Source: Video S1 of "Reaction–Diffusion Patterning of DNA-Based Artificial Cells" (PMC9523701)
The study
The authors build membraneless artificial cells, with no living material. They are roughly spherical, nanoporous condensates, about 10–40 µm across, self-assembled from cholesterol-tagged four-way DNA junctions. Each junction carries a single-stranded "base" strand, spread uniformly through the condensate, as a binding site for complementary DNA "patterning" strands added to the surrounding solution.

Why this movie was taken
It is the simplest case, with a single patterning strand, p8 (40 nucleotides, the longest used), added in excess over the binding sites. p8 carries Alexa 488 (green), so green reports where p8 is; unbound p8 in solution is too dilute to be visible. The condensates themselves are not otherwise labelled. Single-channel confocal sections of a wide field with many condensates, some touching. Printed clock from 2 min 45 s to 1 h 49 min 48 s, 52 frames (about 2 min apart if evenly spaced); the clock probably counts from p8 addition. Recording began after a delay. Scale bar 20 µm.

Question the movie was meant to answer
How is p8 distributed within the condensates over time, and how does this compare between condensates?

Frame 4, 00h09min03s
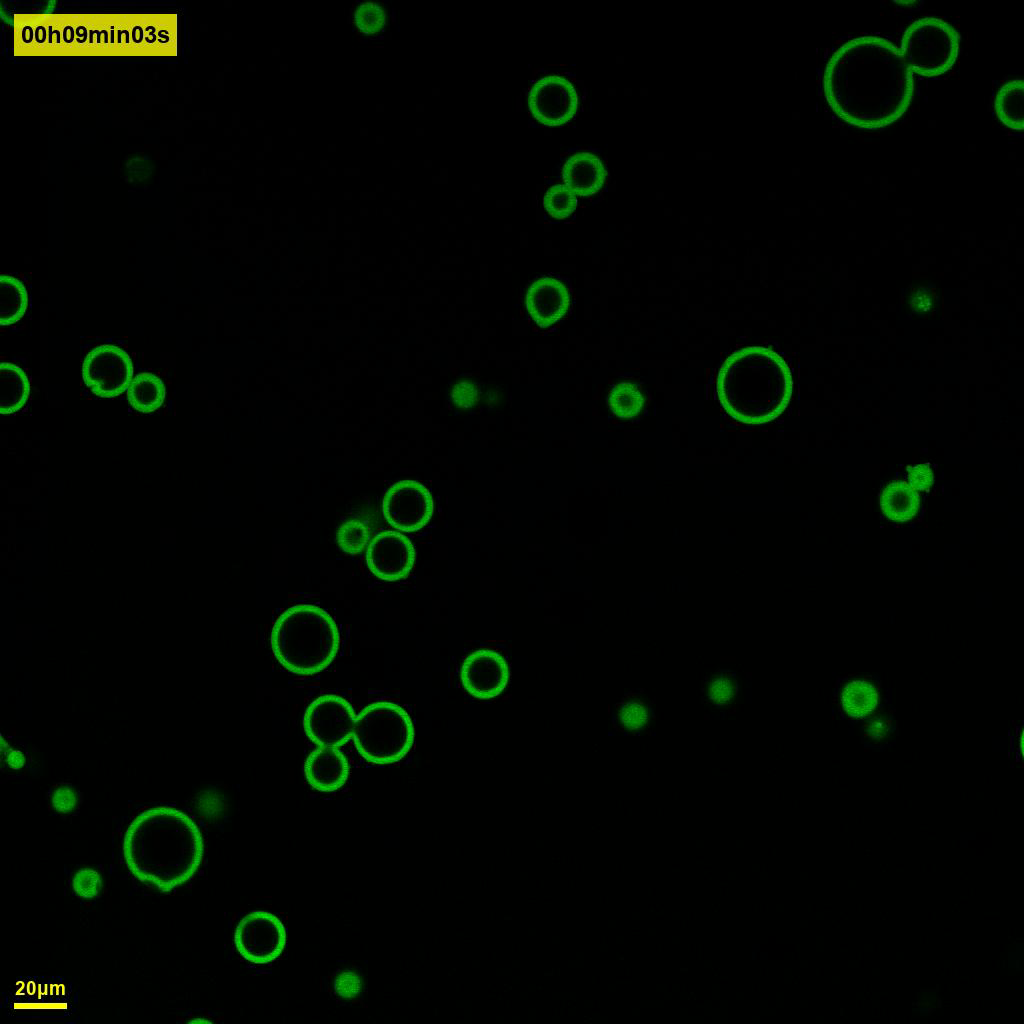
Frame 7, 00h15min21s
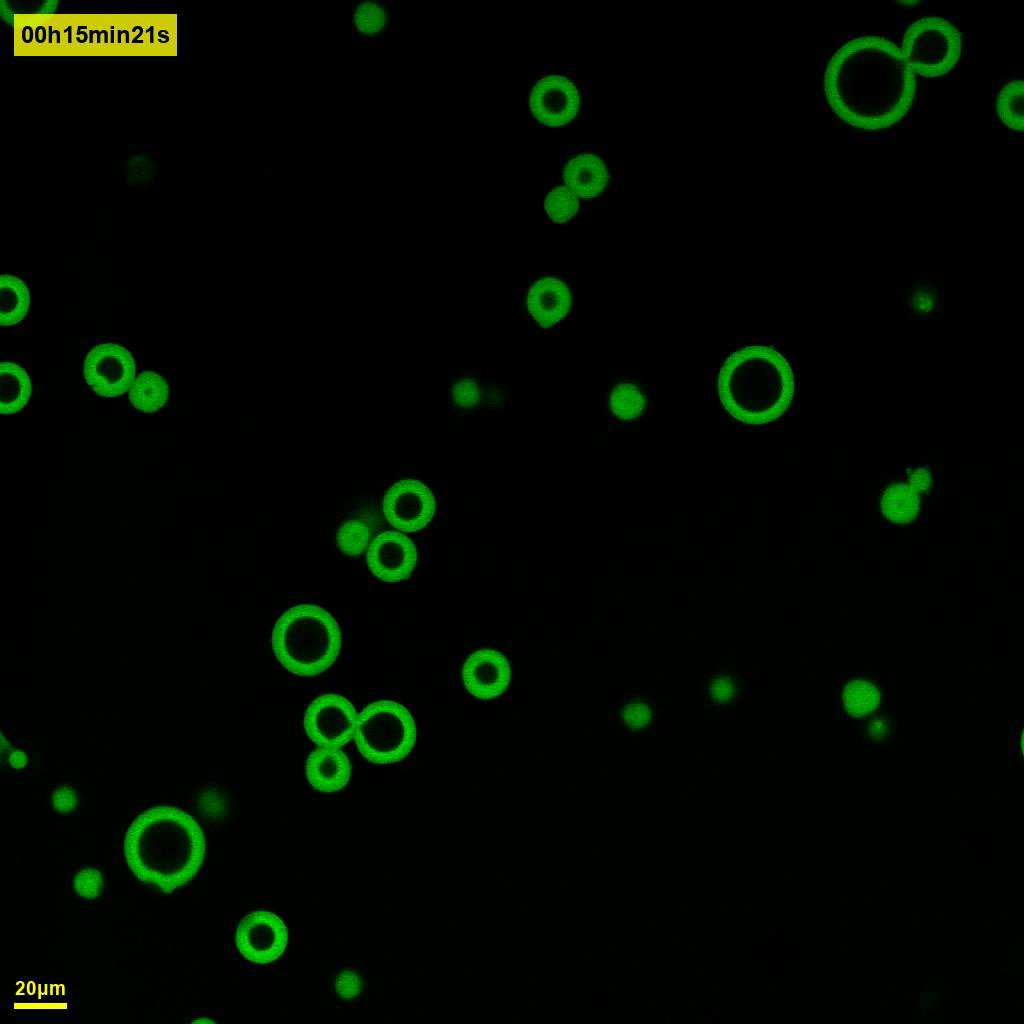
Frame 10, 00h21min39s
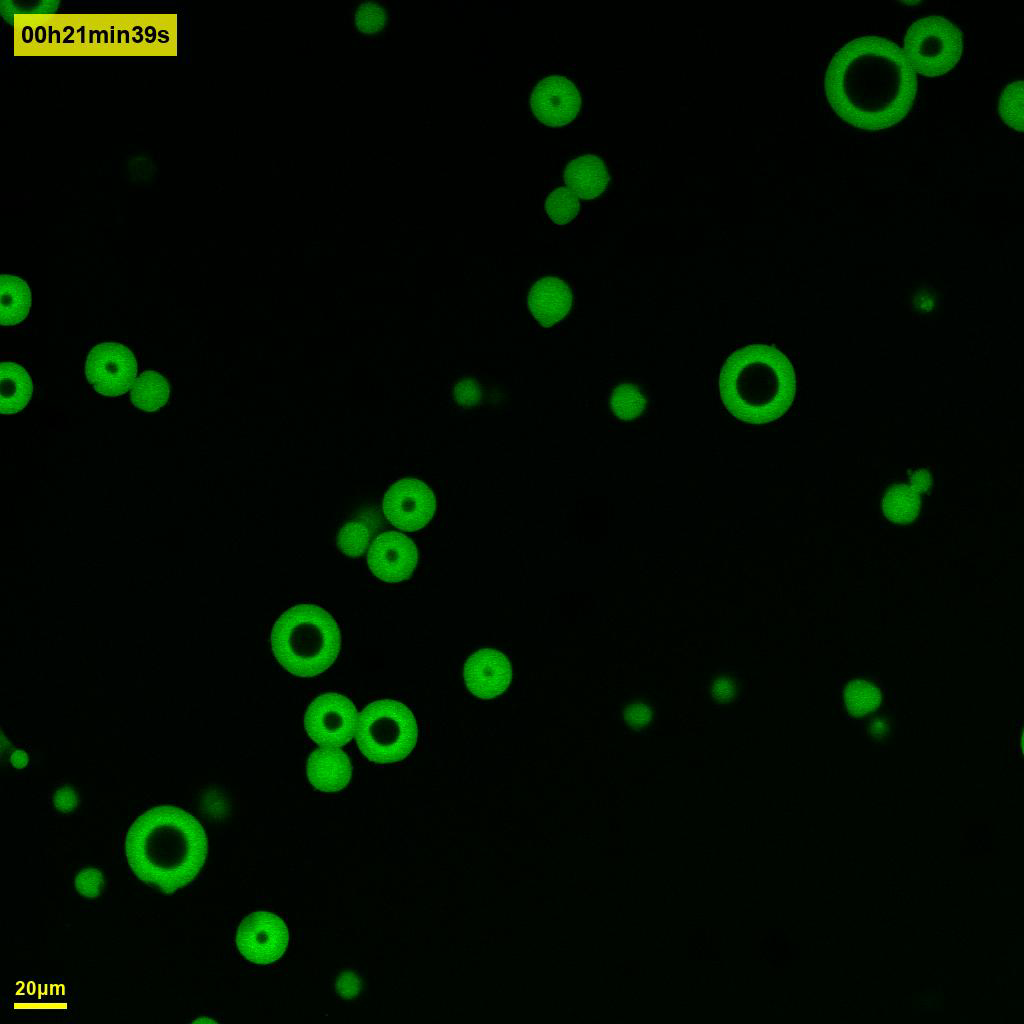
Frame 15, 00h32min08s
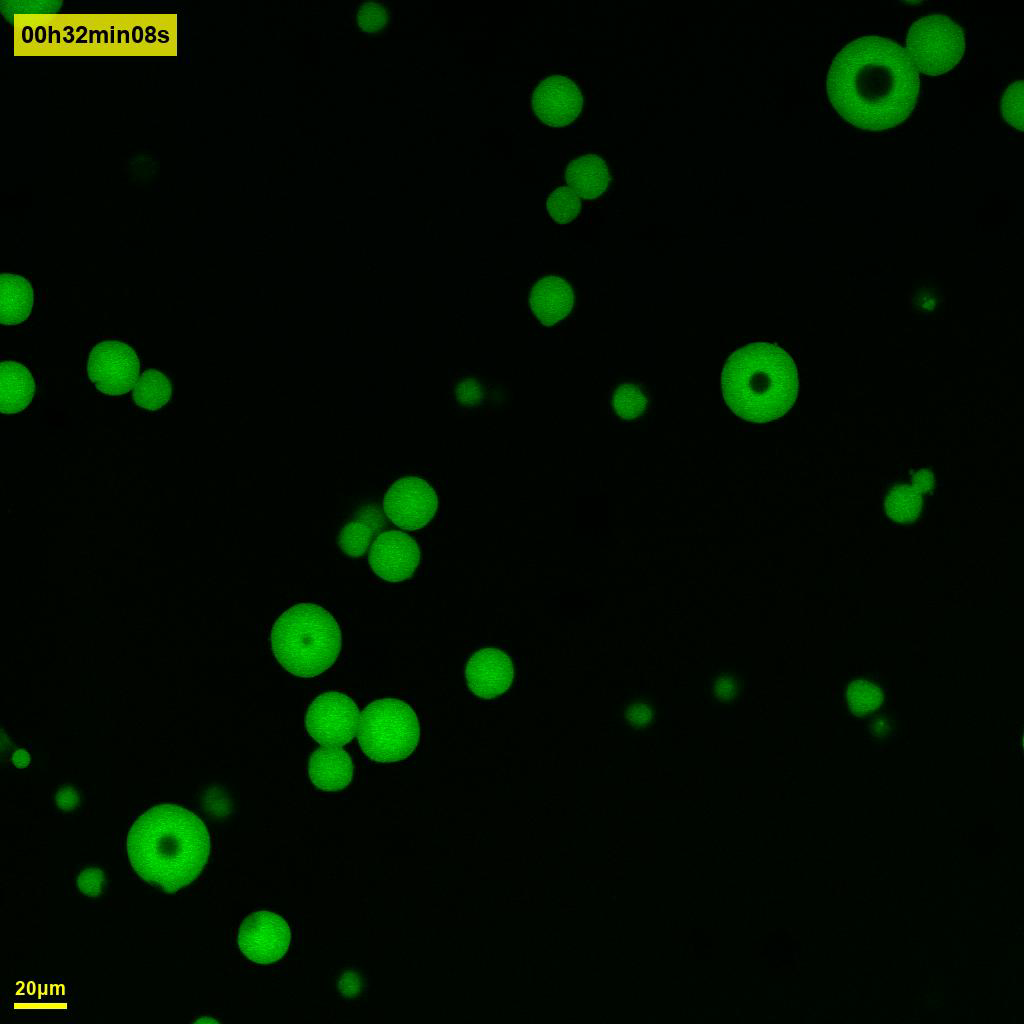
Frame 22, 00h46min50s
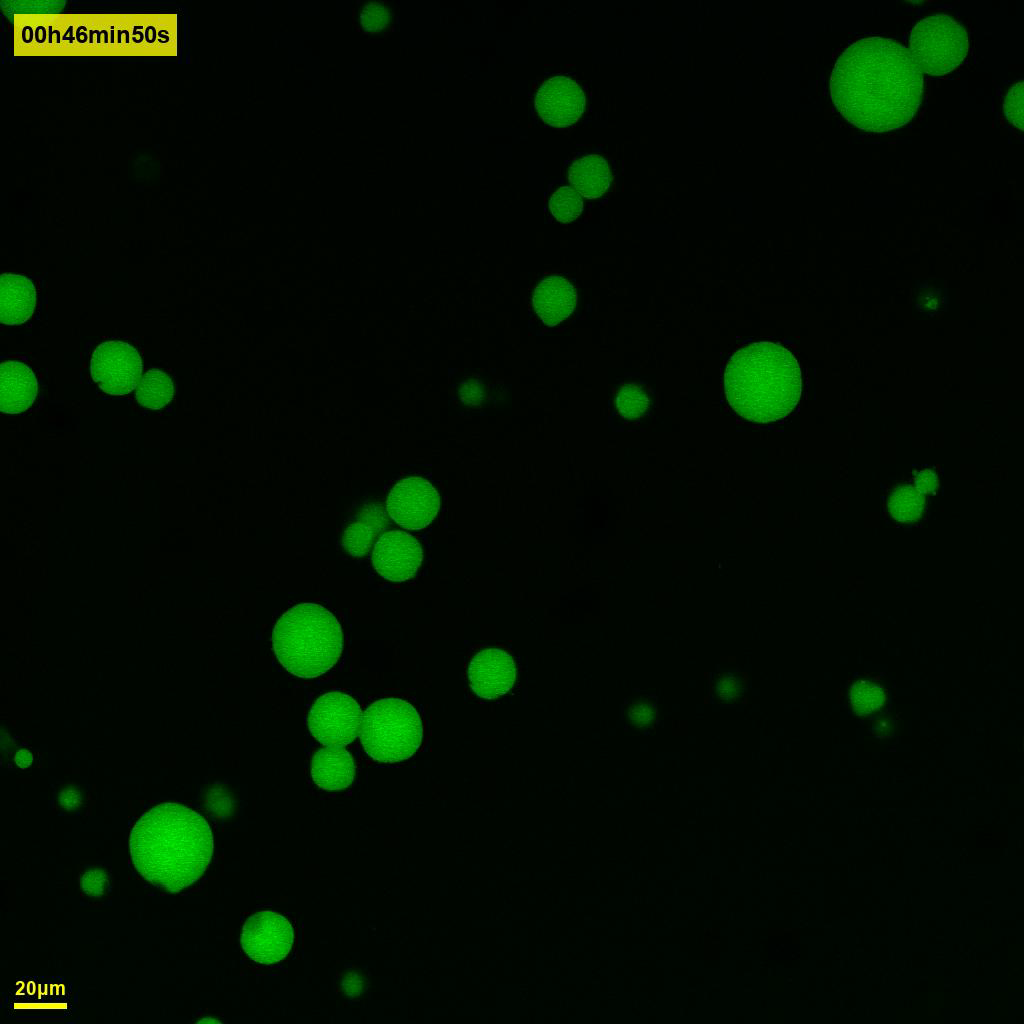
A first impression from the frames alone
P8 fills condensates at a near-constant pace, with filling time roughly proportional to diameter rather than diameter squared. Seen: loaded bands are similarly wide in bodies of 19–35 µm at 15 min. The front does not slow as the loaded shell thickens, and cores close at about 26 min (20 µm), 32 min (24 µm), 34 min (27 µm), 40 min (30–32 µm) and 45–47 min (35 µm). Established: diffusion through a growing saturated shell, with a constant surface supply and immobile sites, should slow at first and scale roughly as diameter squared. Inference: something other than shell transport may share control. Candidates are slow entry at the surface, delivery through solution, slow hybridisation, or loaded network that becomes more permeable as it swells (self-accelerating uptake). The background does not predict this scaling. Sections away from the equator could distort it.

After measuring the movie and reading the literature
Filling time tracks diameter; supply probably rises slowly
In this movie DNA spheres fill with a labelled strand in a time proportional to their diameter, and ordinary diffusion can account for it if the supply at the surface rises over tens of minutes, as the source paper's own model already assumes.

In this movie DNA spheres take up a fluorescent strand, p8, that binds sites fixed throughout their volume. The first reader noticed that filling time goes as diameter and that the front does not slow. Both are seen. In 13 bodies of 18-35 um the exponent is 1.05 (95% CI 0.98-1.18), and 1.03 with a second tracker. In 13 of 13 the band widens as t^0.78 to t^1.06 while thin, where diffusion would give t^0.5. The same measure returns 2.11 on synthetic constant-supply diffusion, so it could have seen the classical law. The claim covers this movie only: the three-strand movie gives 1.38 (1.20-1.58), and two others cannot decide.

The cause is untested. Free p8 at the surface cannot be read from these files. What can be shown is sufficiency: shell diffusion with a slowly rising surface concentration predicts each left-out body better than constant supply in 13 of 13. With the authors' own entry rate, about 0.33e-3 per s (Fig. S11), the fit returns D=3.8e-8 cm2/s, within their range, and their Fig. S12c disfavours the constant-supply limit. So the reader's "something other than shell transport" is, most simply, the entry term already in the paper's model.

Several results go the other way. A constant front speed fits nearly as well: the ramp wins in only 8 of 13 bodies at face value, and speed is slightly better in the two-strand movie. The ramp rate is loosely fixed and changes with the assumed section height. The p1 movie needs no ramp. Linear fronts from self-accelerating uptake are known in swelling DNA condensates (PMC12373509); little swelling is seen here, but permeability was not measured.

I also asked whether the supply rises in the solution itself. Background green climbs with a time constant near 18 min, and p1 filling depends on position. But p8 filling in this movie depends neither on position nor on local background (Spearman 0.30, p=0.32, wrong sign), and glare is not excluded. This reading stays open at about one in four.

The paper plots these fronts for bodies of different size beside its fits in hand-picked equatorial sections (Fig. S4; closure by eye, exponent about 1.2), so sectioning cannot be the whole story. It does not state the scaling in the passages read and names D as the main determinant of speed. Verdict: a sound measurement whose data and sufficient explanation are already in the source; little is left as new.

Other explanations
1. Constant supply, well-mixed solution, no delay. Predicts exponent 2 and a slowing front; loses in 13 of 13 bodies. About 2%. With a free ~6 min delay it is better (LOO 0.97 um; 0.53 at section height 10 um) but still loses in 11-13 of 13. About 5%.
2. Off-equator sections faking the scaling. Sections do distort. But the authors chose equatorial slices by hand from z-stacks and their Fig. S4 closes, by my eye, near 47, 40, 30, 22, 16 min for R 17, 15, 11, 9, 7 um, exponent about 1.2. About 3% as the whole cause.
3. Constant interface resistance in series with diffusion. Poor at face value (1.07 um), good only at section height 8 um (0.39). About 10%.
4. Constant front speed from self-accelerating permeability. Fits almost as well (above). Against: apparent diameter growth 0-5%, confounded by focus drift, versus about fourfold volume swelling in the known case; lattice unchanged with strands bound, Fig. S2 caption; exponent 1.38 in the three-strand movie. Permeability itself is untested. About 10%.
5. Slow hybridisation. Would make filling independent of size and the front diffuse; neither is seen (inference). Under 1%.
6. The rising background is glare or gain, not free p8. Gain unlikely: outer-shell brightness in the largest body falls 126 to 107 as background rises. Glare is open: background loosely follows total condensate light, dark spots may be dirt, and 8-bit clipping hides the zero.

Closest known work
Nearest: PMC9523701 (source, opened): same data, plots the fronts and fits them with a slow kin. What is left as new is only the stated exponent (13 bodies in one movie) and the remark that a rising supply suffices for it.
PMC12373509, Ballistic diffusion fronts in biomolecular condensates, 2025 (opened in passages): binding strands invade DNA condensates with a sharp front linear in time that accelerates at the end. Same: DNA condensate, binding strand, linear front. Differs: single-stranded DNA condensates swelling about fourfold in volume through an arrested-to-dynamic transition, with a high-intensity front; here swelling is slight. I found no filling-time-versus-size scaling in the passages read.
PMC7912653 and PMC8293047 were seen as abstracts only and do not address this.

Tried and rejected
Swelling as driver: apparent growth depends on size as focus drift predicts. Collapse of one coordinate: band width had the smallest spread at face value (CV 0.059; shell-diffusion coordinate 0.098, surface flux 0.092), which on its own favours constant speed, but the ranking changes with assumed section height. Resistance plus ramp adds little. Local background as predictor of filling: no relation. Background in other movies is 1.5-2.7 of 255, at the codec floor. A check returned no output and was rerun in lighter form. Withdrawn from my first draft: the claim that similar kin for p1 and p8 supports delivery.

